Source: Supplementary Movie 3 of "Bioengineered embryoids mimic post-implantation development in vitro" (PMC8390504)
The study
The authors grow mouse embryonic stem cells (ESCs) into epiblast-like (EPI) aggregates and trophoblast stem cells (TSCs) into separate aggregates in hydrogel microwells. At 72–75 h they place one of each together in a low-attachment U-bottom well in serum-free N2B27 medium. They call the pair an EpiTS embryoid and use it to study early post-implantation development.

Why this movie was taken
It is one of four movies comparing starting aggregate sizes; here about 100 ESCs and about 25 TSCs were seeded per microwell. Brightfield is overlaid with green (GFP-labelled TSCs) and red (mCherry reporter of T/Bra, Brachyury, a primitive streak and early mesoderm gene). The EPI aggregate is the part without the TSC label. The ESC line is also listed as carrying a Sox1:GFP reporter, but the legend assigns green to the TSCs. Single view, one frame every 2 h; the printed clock (hours of culture) runs from 76 to 144 h. Scale bar 200 µm.

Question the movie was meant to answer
With this combination of starting sizes, does the T/Bra reporter appear in the embryoid, and if so when, where and over how much of it?

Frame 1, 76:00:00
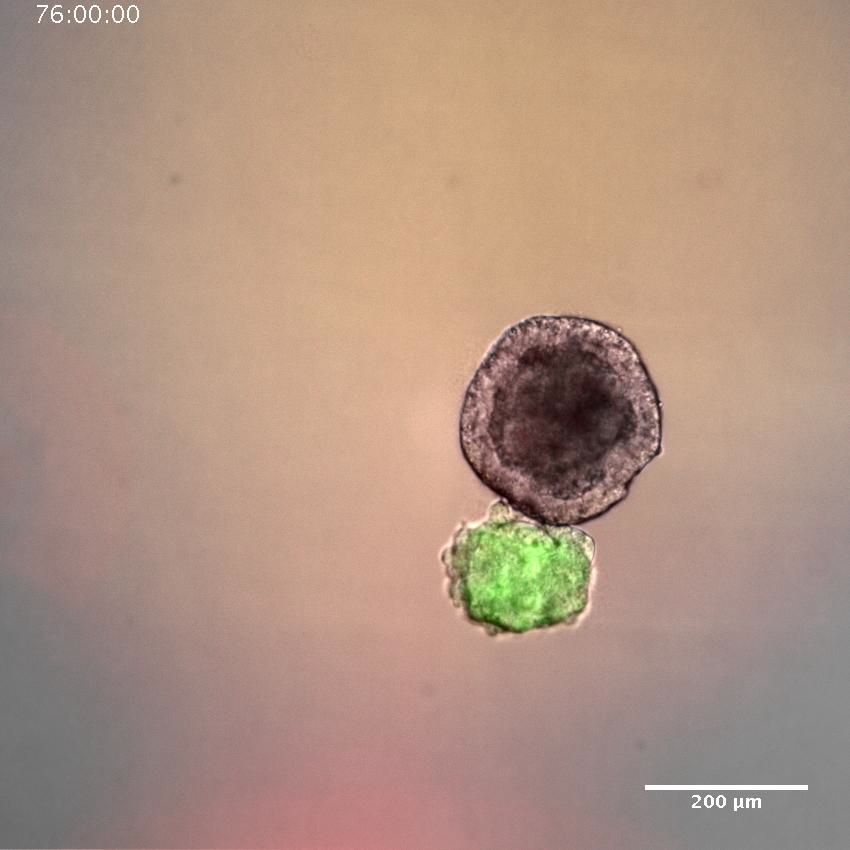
Two stem-cell aggregates stand in for neighbouring tissues of the early post-implantation mouse embryo: the ESC-derived EPI aggregate for the epiblast, and the GFP-labelled TSCs for the extraembryonic ectoderm. In the embryo, epiblast Nodal helps maintain the extraembryonic ectoderm, which in turn supplies BMP4; BMP4 induces Wnt3, and together with Nodal signalling this switches on T/Bra in the proximal posterior epiblast, where the primitive streak forms. The experiment asks whether a TSC aggregate of this size can trigger or position that response in an EPI aggregate of this size, in serum-free medium with no added axis-giving signal.

At 76 h, one to four hours after pairing, the two tissues touch but have not merged. The EPI aggregate, about 250 µm across, has a smooth outline and a paler rim around a dense core; the rim is probably an epithelial layer, while the core could be packed cells or debris, since brightfield cannot resolve a lumen. The TSC aggregate is smaller, about 180 µm, and its knobbly edge suggests less tightly compacted surface cells. They meet over a narrow contact, with a notch still on either side. No localised T/Bra signal stands out in the EPI cells; the diffuse haze lies mostly outside the tissue and is background.

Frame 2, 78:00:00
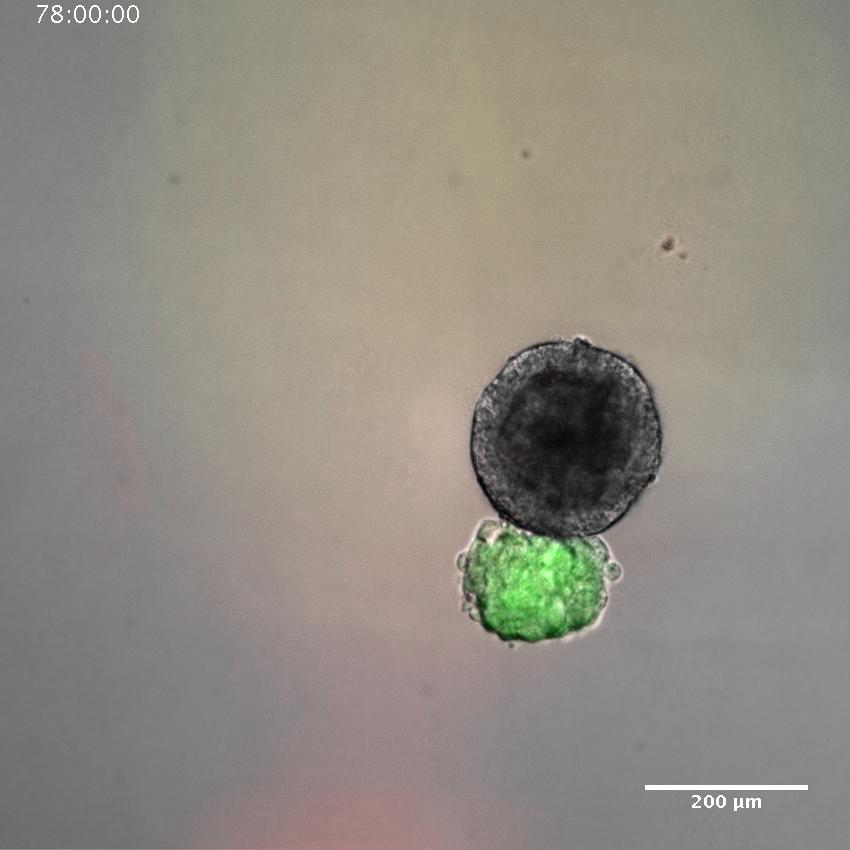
The two tissues are now adhering more broadly, the first step towards exchanging short-range signals. The TSC surface follows the curve of the EPI aggregate over roughly 100 µm or more, and the TSC bulges flanking the contact at 76 h now sit closer against it. Probably cadherin-based adhesion is pulling the looser TSCs onto the EPI surface; E-cadherin is known in both cell types, but this movie cannot show it. The smooth EPI edge still runs unbroken along the junction, so the TSCs are spreading over it, not mixing in.

The EPI aggregate looks rounder and perhaps 5% narrower, which fits surface tension rounding it up, though a rotation or focus shift could do the same and would also explain the less distinct rim. A few rounded, weakly labelled cells or blebs stick out from the TSC flanks, possibly loosely attached or dying.

T/Bra remains undetected: the EPI tissue lost its faint tint together with the background, so that was not reporter.

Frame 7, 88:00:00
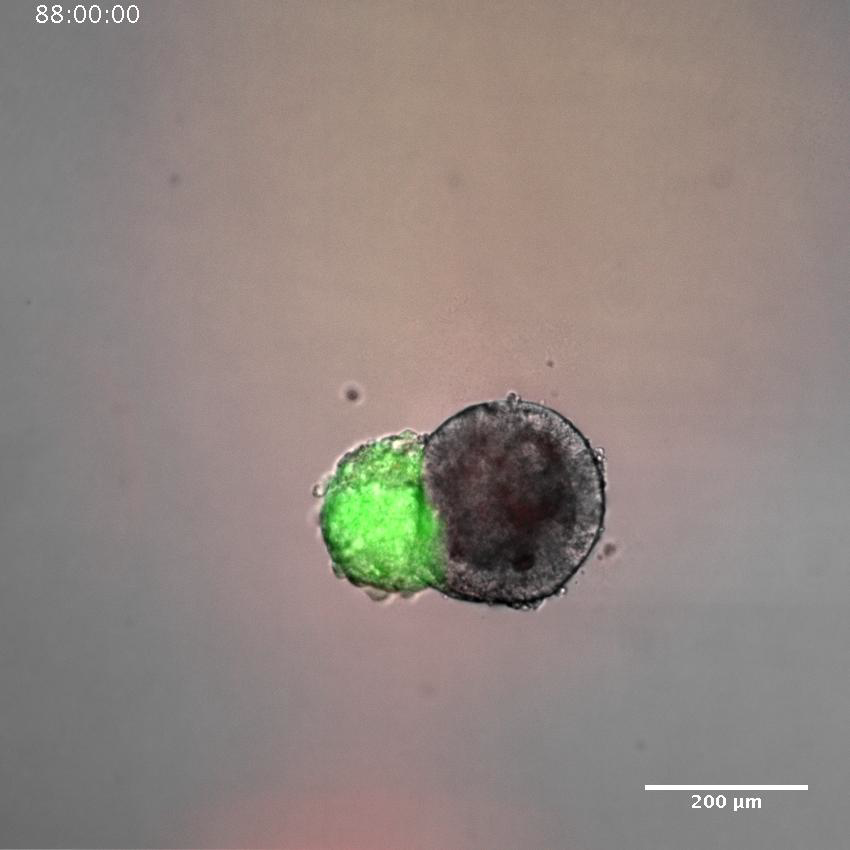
The two tissues have fused into one mechanically coupled body. TSC-EPI contact widens from about 120 to 180 µm, mostly by 84 h, while the pair turns together by nearly a quarter turn without separating. The turn itself is probably passive rolling in the well.

The EPI aggregate is also deforming: from 80 h its flank is drawn out towards the TSCs and straightens, partly rounding up again by 88 h. Adhesion is thus probably pulling on both tissues, not just spreading TSCs over a passive ball. The EPI edge is now less distinct along part of the junction, where TSC label grades over it; this could be overlap in depth, so the frames do not establish mixing. A wider interface should favour local BMP4 and Nodal exchange, though no signalling is visible.

A faint reddish tint in the EPI core is not convincing T/Bra: it is diffuse, not concentrated near the TSCs, and the background has reddened too.

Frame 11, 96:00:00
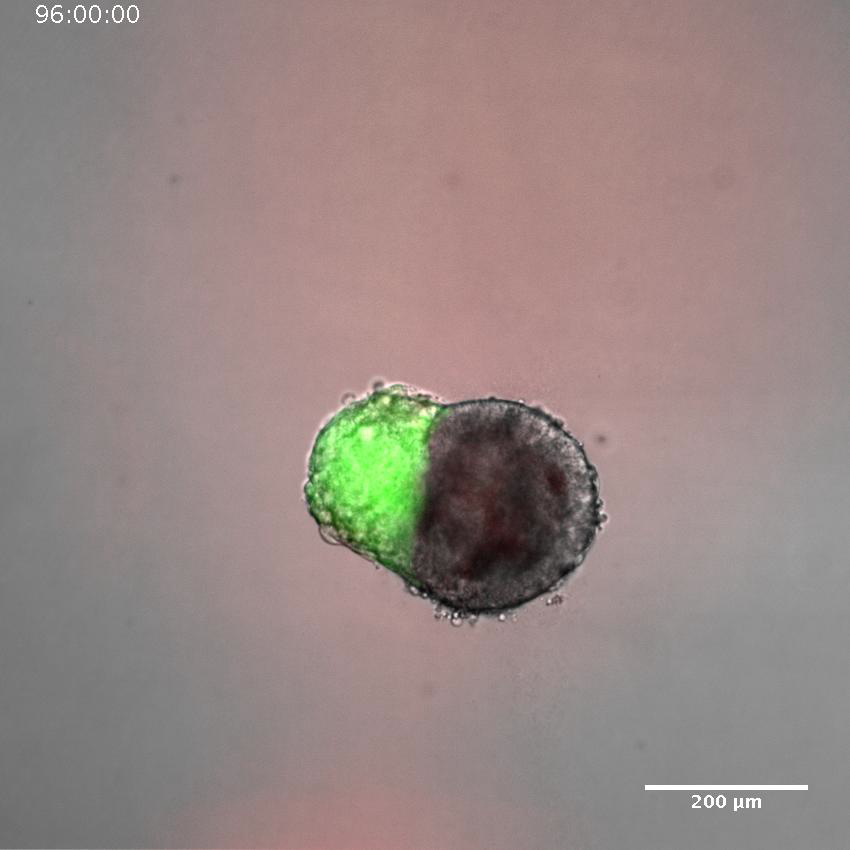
The two tissues are rounding into a shared contour while staying separate compartments, as expected when TSC-EPI adhesion lowers the energy of the shared interface but each cell type still prefers its own kind. By 92-94 h the notch on one flank has nearly gone and TSCs taper onto the EPI surface; the other notch is shallower. Contact widens by roughly another 10%, then little changes by 96 h. The straighter, mostly clean boundary suggests the earlier label gradation was overlap in depth, not mixing, although one end remains blurred.

The TSC territory looks somewhat larger, through proliferation, spreading or the slight turn of the pair. The EPI aggregate becomes more oval, and fine radial striations in its rim away from the TSCs fit tall epithelial cells around the dense core. Small rounded bodies gather on its surface, probably shed or dying cells.

T/Bra is still not convincing. A small reddish spot persists deep opposite the TSCs from about 92 h, but it lies in dark tissue where the rising background or autofluorescent dead cells would show.

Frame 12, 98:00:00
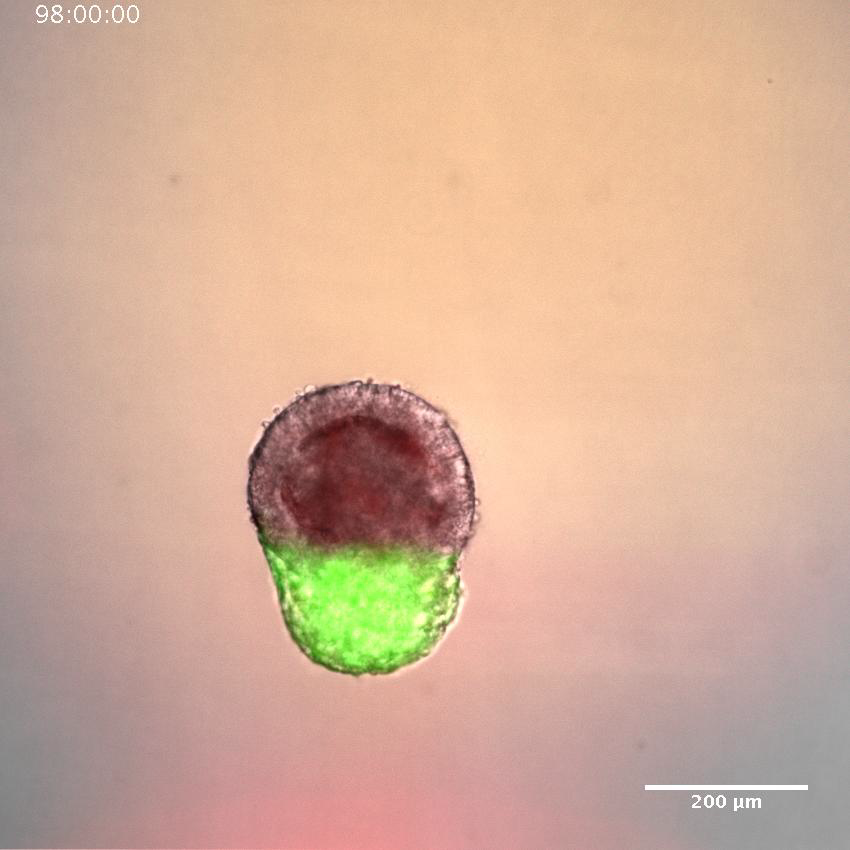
The fused pair survives an abrupt disturbance with its compartments and its mechanical integrity intact. Between two frames it turns by about a quarter turn and shifts by about 120 µm, after being almost still for the two hours before, and several of the rounded bodies gathered on the EPI surface are gone. The bright haze of the 76 h frame also returns. A medium change or other handling explains all this best, so neither the turn nor the lost debris is tissue behaviour. TSCs and EPI cells still move as one body of nearly unchanged length, about 360 µm.

The new view shows EPI tissue organisation more clearly: a paler, radially striated layer roughly 40 µm thick caps a dense core and is hard to follow at the TSC side. This strengthens the case for a tall, epiblast-like epithelium, but changed orientation or focus could expose it as readily as two hours of remodelling. The core could still be packed cells, or debris in a cavity. TSC-EPI contact looks about 15% wider, though that too may be viewpoint. Label grades over the boundary again, so the sharpness seen at 96 h depends partly on the view.

T/Bra remains unconvincing: the tint in the mCherry channel covers the whole EPI profile, is not concentrated beside the TSCs, and rises with the background. The earlier spot is no longer distinct.

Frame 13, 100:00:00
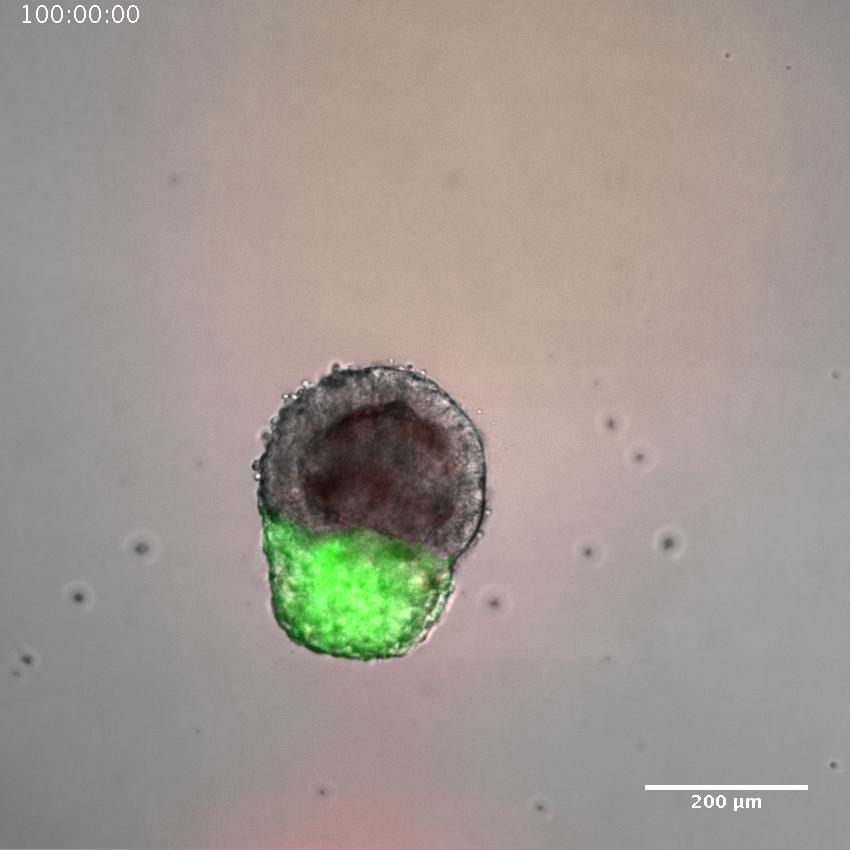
The EPI cells keep their tissue organisation, and this view makes it easier to follow. The paler, radially striated layer is about 40-50 µm thick and now continues as a thinner, less even band between the dense core and the TSCs. This fits a tall epithelium enclosing the core on all sides, including where TSC signals would arrive, although overlap in depth could blur that side. The layer looks slightly thicker in places, but a small roll or focus change could explain this, and whole-pair length (about 360 µm) and EPI width (about 280 µm) are unchanged.

TSCs and EPI cells still do not visibly mix. Their boundary is sharper and more curved, with TSCs reaching further along one EPI flank while a notch remains on the other, so adhesion is uneven or seen obliquely.

The core's reddish tint falls with the background, supporting the view that most of it was not T/Bra. Weak patches remain deep in the core, but they are neither bright nor concentrated at the TSC contact, so reporter onset is still not established.

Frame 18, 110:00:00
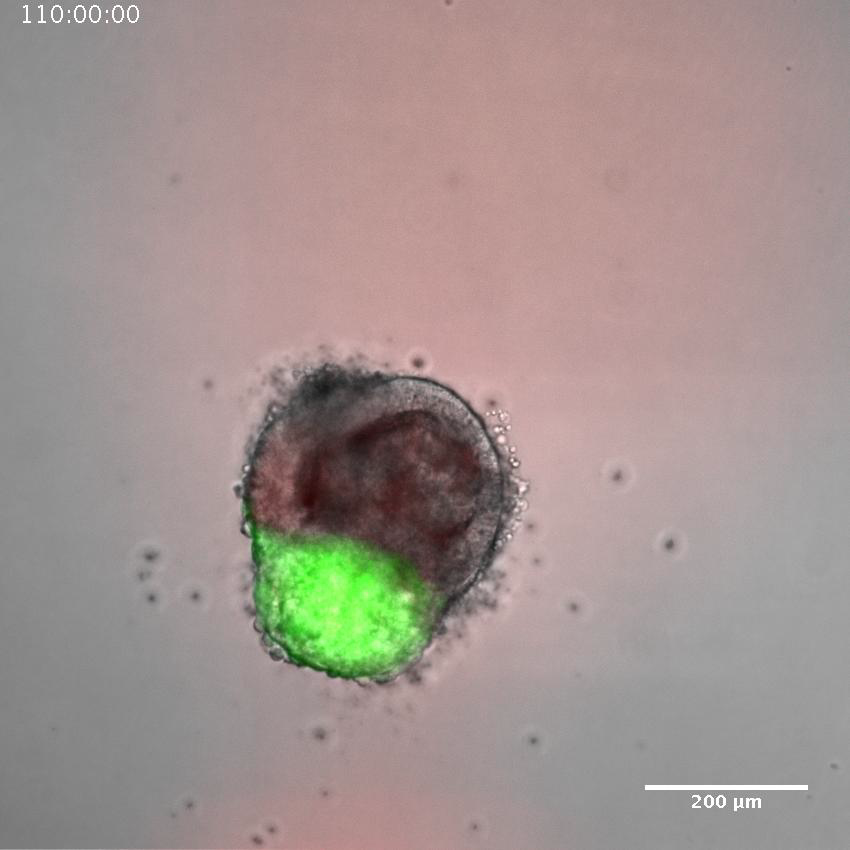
A group of EPI cells next to the TSC contact switches on T/Bra, the first convincing onset here. The two EPI flanks look alike in the mCherry channel until about 102 h; from 106 h the pale epithelium on the flank where TSCs reach furthest rises above the opposite rim, and by 110 h it is about three times as bright. The patch then measures roughly 60 by 120 µm, about a tenth of the EPI profile. The background reddens a little too, but the opposite rim does not rise, so background does not explain the patch; the core's tint remains ambiguous.

Just before onset, at 102-106 h, GFP-labelled cells extend as a thin tongue up the outside of this same flank, so the responding cells have TSCs on two sides. This fits TSC-derived BMP4 engaging Wnt and Nodal signalling in nearby EPI cells, though other cells at the contact stay dim, so proximity alone is not sufficient. Reporter maturation means transcription probably began hours earlier.

The EPI compartment widens from about 280 to 315 µm, probably through proliferation, perhaps with core expansion, since its rim thins opposite the patch. Surface bodies and a dark deposit away from the TSCs suggest increased cell shedding or death. TSC territory grows less.

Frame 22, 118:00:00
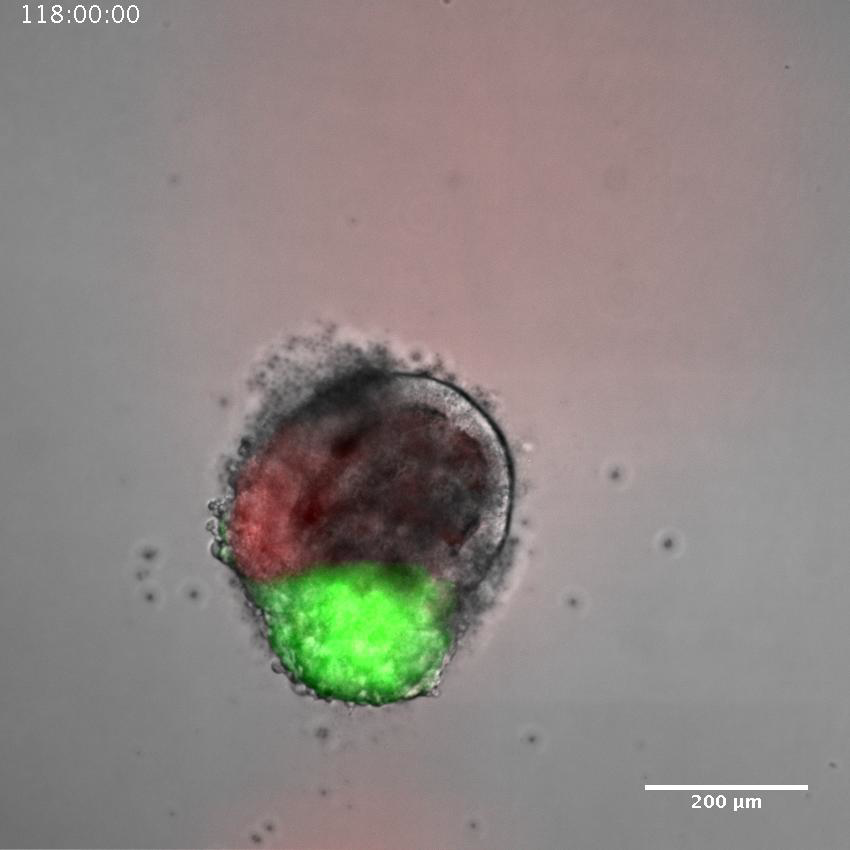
The EPI cells beside one end of the TSC contact strengthen and expand their T/Bra response, confirming the onset seen at 110 h. The mCherry excess over the opposite epithelium about doubles while the background fades, and the patch reaches roughly 90 by 170 µm, nearly a fifth of the EPI profile. It touches the TSCs and fades along the flank away from them, while the opposite epithelium stays dark. This resembles a proximal, one-sided streak-like domain. Wnt-Nodal feedback is probably recruiting neighbours, but division, movement or reporter accumulation could also enlarge it. The core's tint mostly falls with the background, though dark signal next to the patch may be T/Bra cells overlying it.

The EPI aggregate widens to about 350 µm, partly because the T/Bra flank bulges outward, and the junction flattens. The TSC tongue along that flank now shows only as a few rounded, labelled bodies at the EPI surface; they could be detaching cells, or the visible parts of a thin layer obscured by shed material. No EPI cells are seen leaving the epithelium to migrate, so gastrulation-like movement is not established. Shed material thickens along the adjoining EPI surface.

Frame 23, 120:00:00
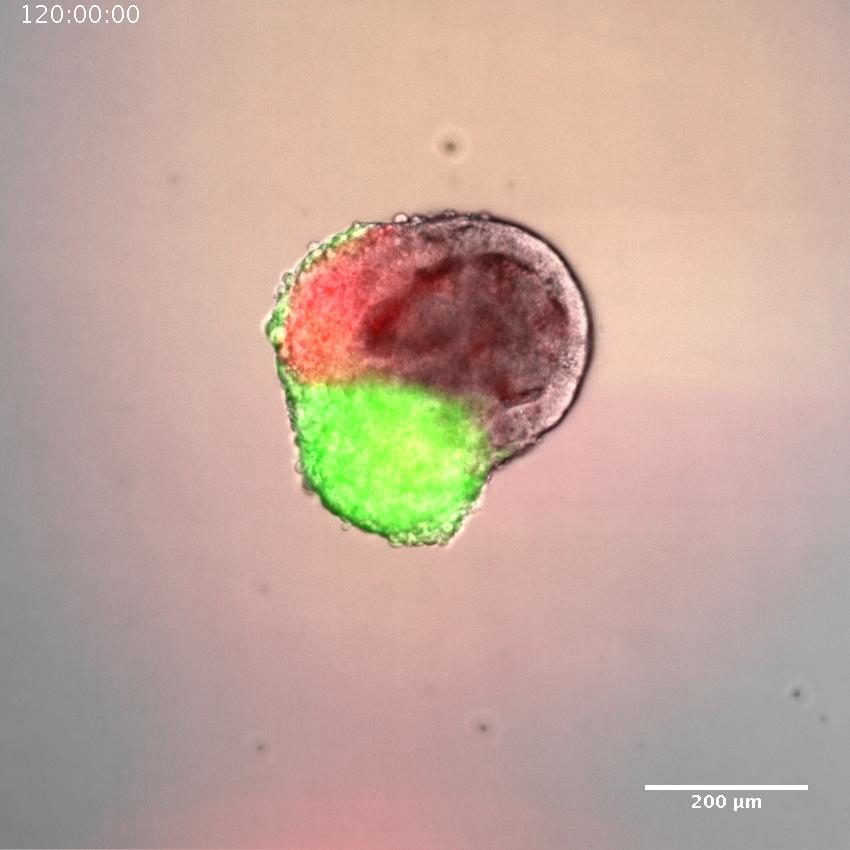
The EPI cells keep their one-sided T/Bra domain through an abrupt change around the embryoid, which suggests a tissue-held pattern. The loose surface material is gone, the pair has shifted by about 200 µm and the bright haze has returned, as at 98 h; a medium change or handling is the simplest explanation, and the tissue did not clear the debris itself. The mCherry patch is now about 110 µm deep and runs roughly 260 µm along the curved flank, still touching one end of the TSC contact, while the opposite epithelium stays much weaker. Its brightness over the opposite epithelium is clearly higher than two hours earlier, but this step coincides with the disturbance and the loss of covering debris, so it cannot be read as two hours of new expression.

The cleared view shows GFP-labelled cells as a thin, knobbly layer over much of the T/Bra flank. T/Bra cells therefore have TSCs beside and outside them, which could raise local BMP4 exposure. The opposite notch also persists. Sharp, folded edges around the dense core make an internal cavity more plausible, but do not prove one.

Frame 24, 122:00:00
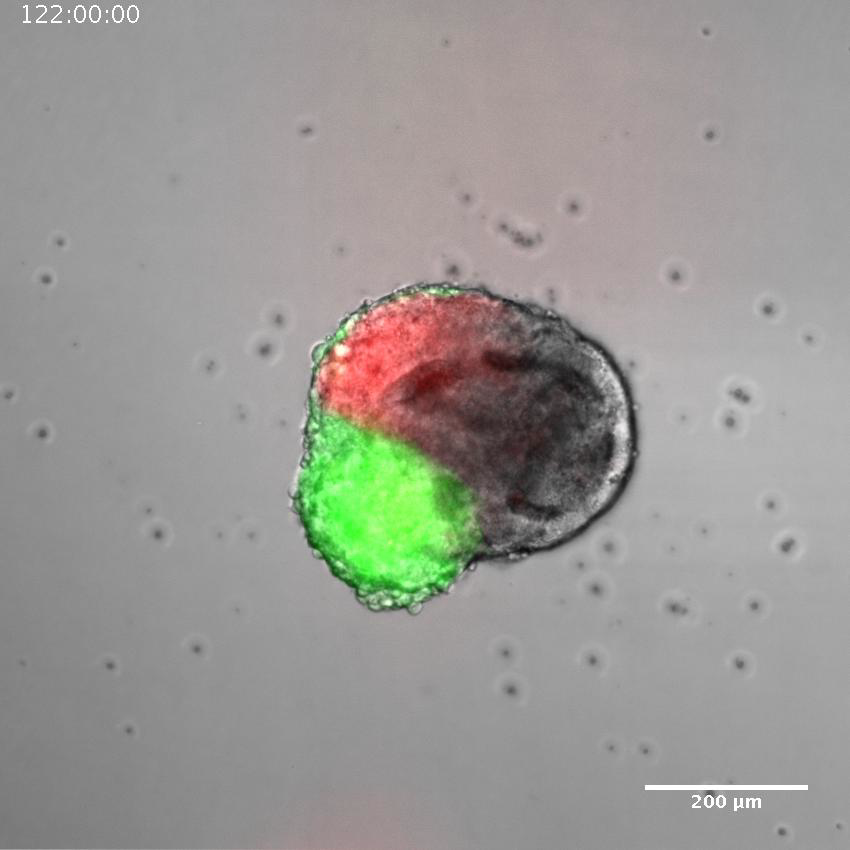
The EPI cells hold T/Bra as a strongly one-sided domain, and the fading background now separates reporter from haze. mCherry stays bright in the thick epithelium between one end of the TSC contact and the adjoining flank. It declines over roughly 200-250 µm along that flank, while the epithelium opposite reads almost grey. Most of the core's former tint also disappears, so it was background; the dark red beside the patch remains and is probably T/Bra cells over or lining the core.

A much weaker signal follows the TSC contact towards the opposite notch, suggesting a graded response in contact-side EPI cells, though out-of-focus light from the patch could contribute. The bright patch is not clearly larger, so these two hours show maintenance more than recruitment.

GFP-labelled cells still coat the T/Bra flank. A few bright spots there carry both signals, more likely overlapping or dying cells than converted TSCs. The pair also turns slightly, probably passively, and keeps its compartments.

